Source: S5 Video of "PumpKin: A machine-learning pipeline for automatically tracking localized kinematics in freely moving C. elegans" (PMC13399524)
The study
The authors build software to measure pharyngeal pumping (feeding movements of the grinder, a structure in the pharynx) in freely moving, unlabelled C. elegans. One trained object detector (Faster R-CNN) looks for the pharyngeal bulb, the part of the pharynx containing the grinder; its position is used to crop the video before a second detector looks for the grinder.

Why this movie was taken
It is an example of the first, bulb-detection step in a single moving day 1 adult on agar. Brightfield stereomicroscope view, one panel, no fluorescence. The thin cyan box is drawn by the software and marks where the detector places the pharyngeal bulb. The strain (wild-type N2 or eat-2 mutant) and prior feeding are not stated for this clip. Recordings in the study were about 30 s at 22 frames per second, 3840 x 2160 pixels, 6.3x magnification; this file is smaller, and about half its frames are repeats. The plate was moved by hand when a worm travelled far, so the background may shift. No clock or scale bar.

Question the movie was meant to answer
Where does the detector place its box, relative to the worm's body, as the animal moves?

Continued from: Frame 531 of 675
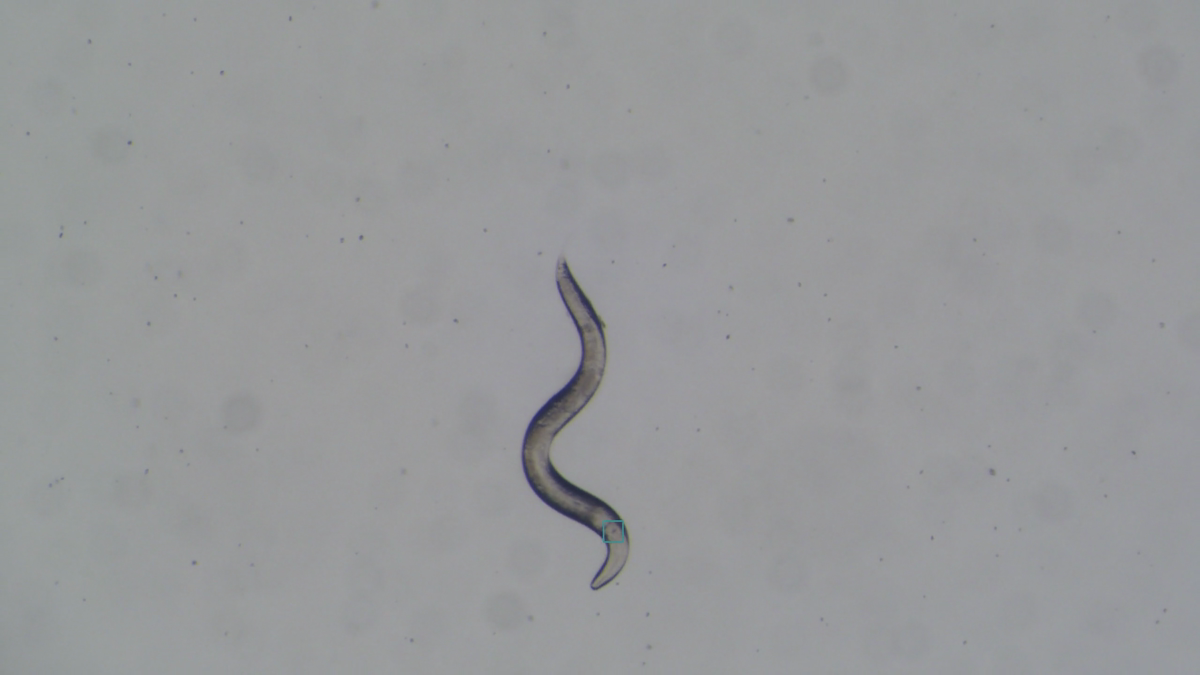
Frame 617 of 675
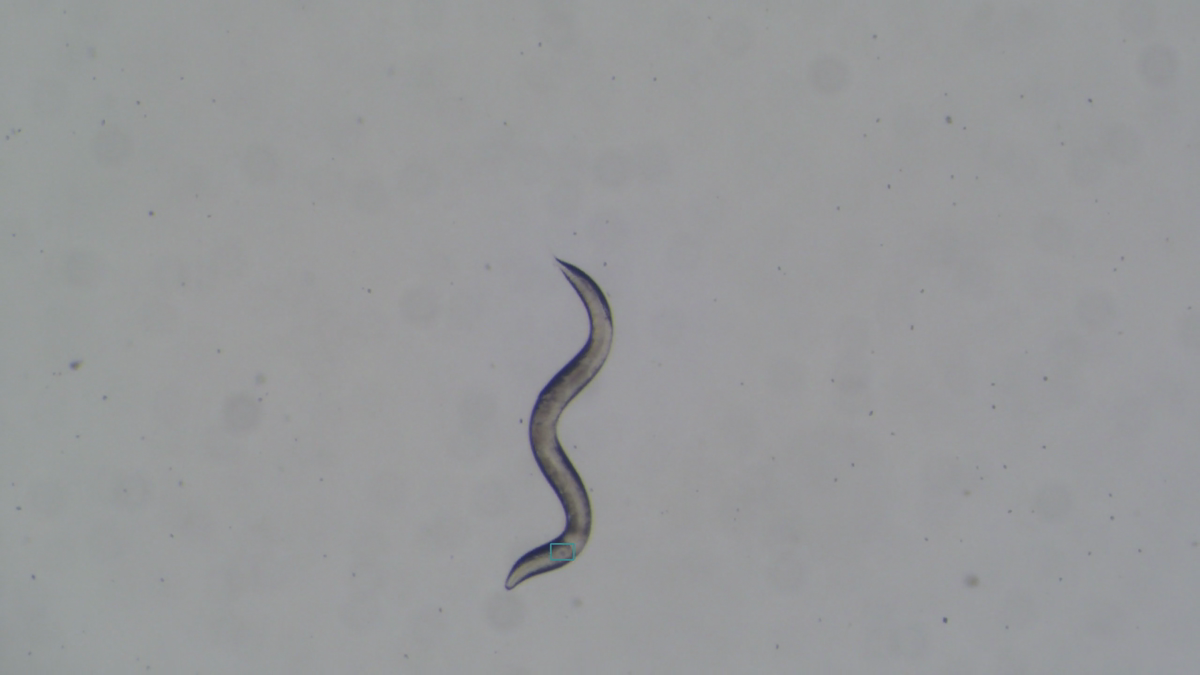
The worm crawls forward through slightly more than two head-swing cycles with no visible reversal, but it almost stops once on the way. Left and right head bends alternate, and each passes behind the bulb toward the tail. Just after its tail clears the clump, the body slows from about 23% to 7% of its length every 14 frames and for a few frames barely moves, while the nose opens and re-curls to the same side twice. It then swings the other way and speeds up again to about 18%. The average cycle of about 40 frames therefore includes this pause.

The pause resembles the earlier stall during nose casting, so the forward drive has probably weakened briefly while the head circuit kept working. In other work, dopaminergic neurons that sense bacterial texture slow crawling on food; a slowing this short, with the clump already behind the tail and then left half a body length back, gives little sign of that response.

The tail-to-bulb axis swings about 10–15 degrees one way, then about 20 back, so a deep bend to one side is largely cancelled by those opposite. The forward circuit probably needs only small corrections to hold its course.

The box follows the bulb, but its longer side lies along the body at one sharp bend and across it at another, so its shape does not report orientation. Pumping remains unreadable.

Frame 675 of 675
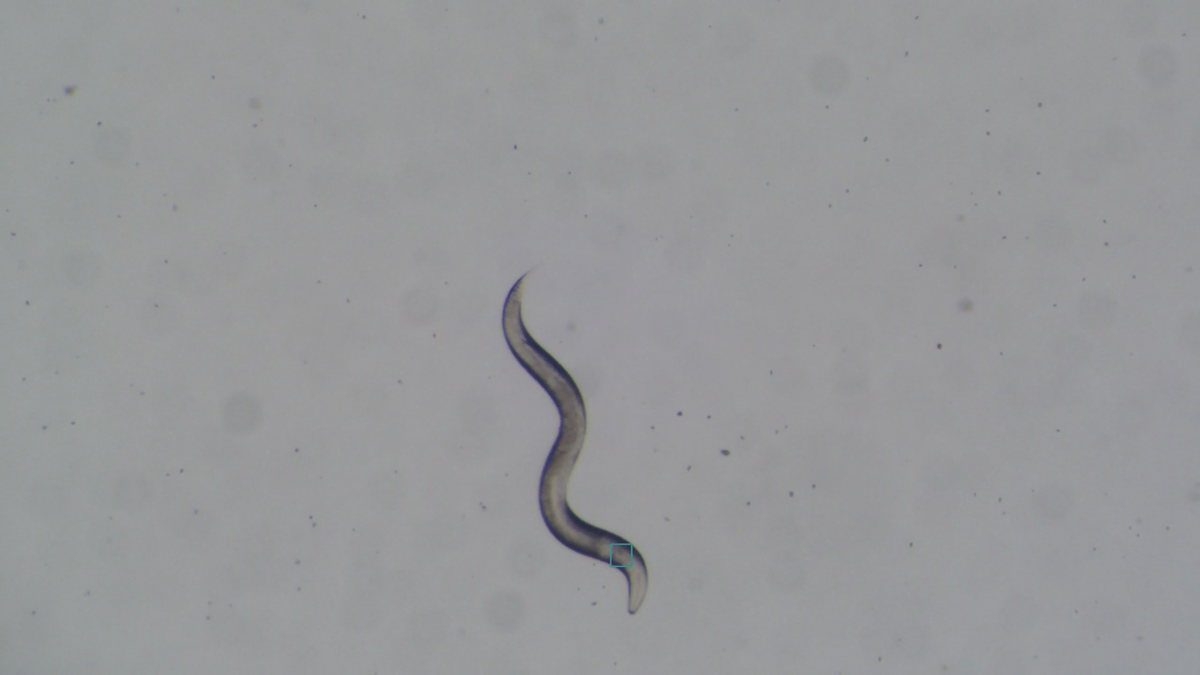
The worm quickens and continues its forward run to the end, easing only briefly in the last frames, with no visible reversal. It passes through nearly two head-swing cycles, matching postures returning after about 30–33 frames, so the slower rhythm I noted did not last. Relative to specks on the agar, the body slides along its track by roughly 21% of its length every 14 frames, against about 17% before, while the slide per cycle stays near half a body length. The forward circuit has therefore probably changed speed through bending frequency more than stride length. In other work, forward speed rises with the activity of AVB and B-type neurons.

The tail-to-bulb axis turns about 15–20 degrees one way over these cycles, consistent with a small bias in the head circuit producing gradual steering.

The box again stays on the bulb, about one-sixth of the way back, just ahead of the dark intestine. Across this clip it follows the bulb through bends, casts and reversals, apart from brief misses. Its changing proportions remain unreliable as a readout of orientation, and pumping is never resolved.

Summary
The worm crawls by passing alternating dorsal and ventral bends from head to tail, so the pharyngeal bulb is carried through every head swing. Older bends stay nearly fixed on the agar while the body slides through them, about half a body length per cycle. The worm runs forward through frames 1–135 with half-swings of about 16–22 frames. It then backs up in two stages of about a fifth of a body length or more (137–169) and goes forward into a deep curl that opens without becoming an omega turn (171–221). Forward runs with full cycles of about 34–38 frames follow, interrupted by nose casts and a stall (311–327) and two short retreats of about 9% (369–377 and 457–465). The nose touches a small clump only after the second retreat, around 471, and the worm slides past it without backing. It nearly stops once more (547–561), then ends with cycles of 30–33 frames. From other work, B-type motor neurons drive forward waves and AVA with A-type neurons drives backing; no neuron is visible here. The grinder is at best a dark spot, so pumping was never readable.

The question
The detector places its box across the body about one-sixth of the way back from the nose (15–19% of body length in every frame with a box), where the pale pharyngeal region gives way to the darker intestine, the level expected for the terminal bulb. Frames 1, 127, 245, 327 and 675 show this with the head swung to different sides and the body facing different ways, and the box also follows the bulb through reversals (137–187). It is missing in six of 338 frames examined (33, 141, 259, 295, 299 and 315), always for one examined frame and always with the bulb in view, then recovers. The bulb is on a curve in all six, but curves as sharp are usually detected, so bending alone does not explain the misses. The box's proportions vary as much when the bulb holds still as when it turns. The movie answers the question clearly for this worm's box position. It answers reliability only partly: every second frame was examined, and no independent outline of the bulb tests precision.

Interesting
1. Over 21 overlapping forward cycles, length varied from about 31 to 48 frames, but the slide per cycle stayed at 52 ± 4% of body length, so speed followed bending frequency. The longest cycles include stalls. The forward circuit may set speed mainly through frequency. Fairly sure for this worm; test by tracking midlines in many worms with AVB or B-type calcium imaging.

2. The nose cast repeatedly to one side about every 10 frames (311–327) and again around 545–559. Both times the body nearly stopped as the nose opened. A faster head rhythm may continue while forward drive falters. Sure of the casts and stalls, unsure of the cause; test by silencing RMD or SMD at full frame rate.

3. The head was nearly straight while the body slid back in both stages of the long reversal (137–169) and in the retreat at 457–463, but stayed curled in the retreat at 369–377. Tyramine released by RIM relaxes the head in touch-evoked escape (PMC4562599) and might act here, although passive pulling could also straighten the head. Low confidence; test by comparing head curvature during spontaneous reversals in wild type and tdc-1 or lgc-55 mutants.

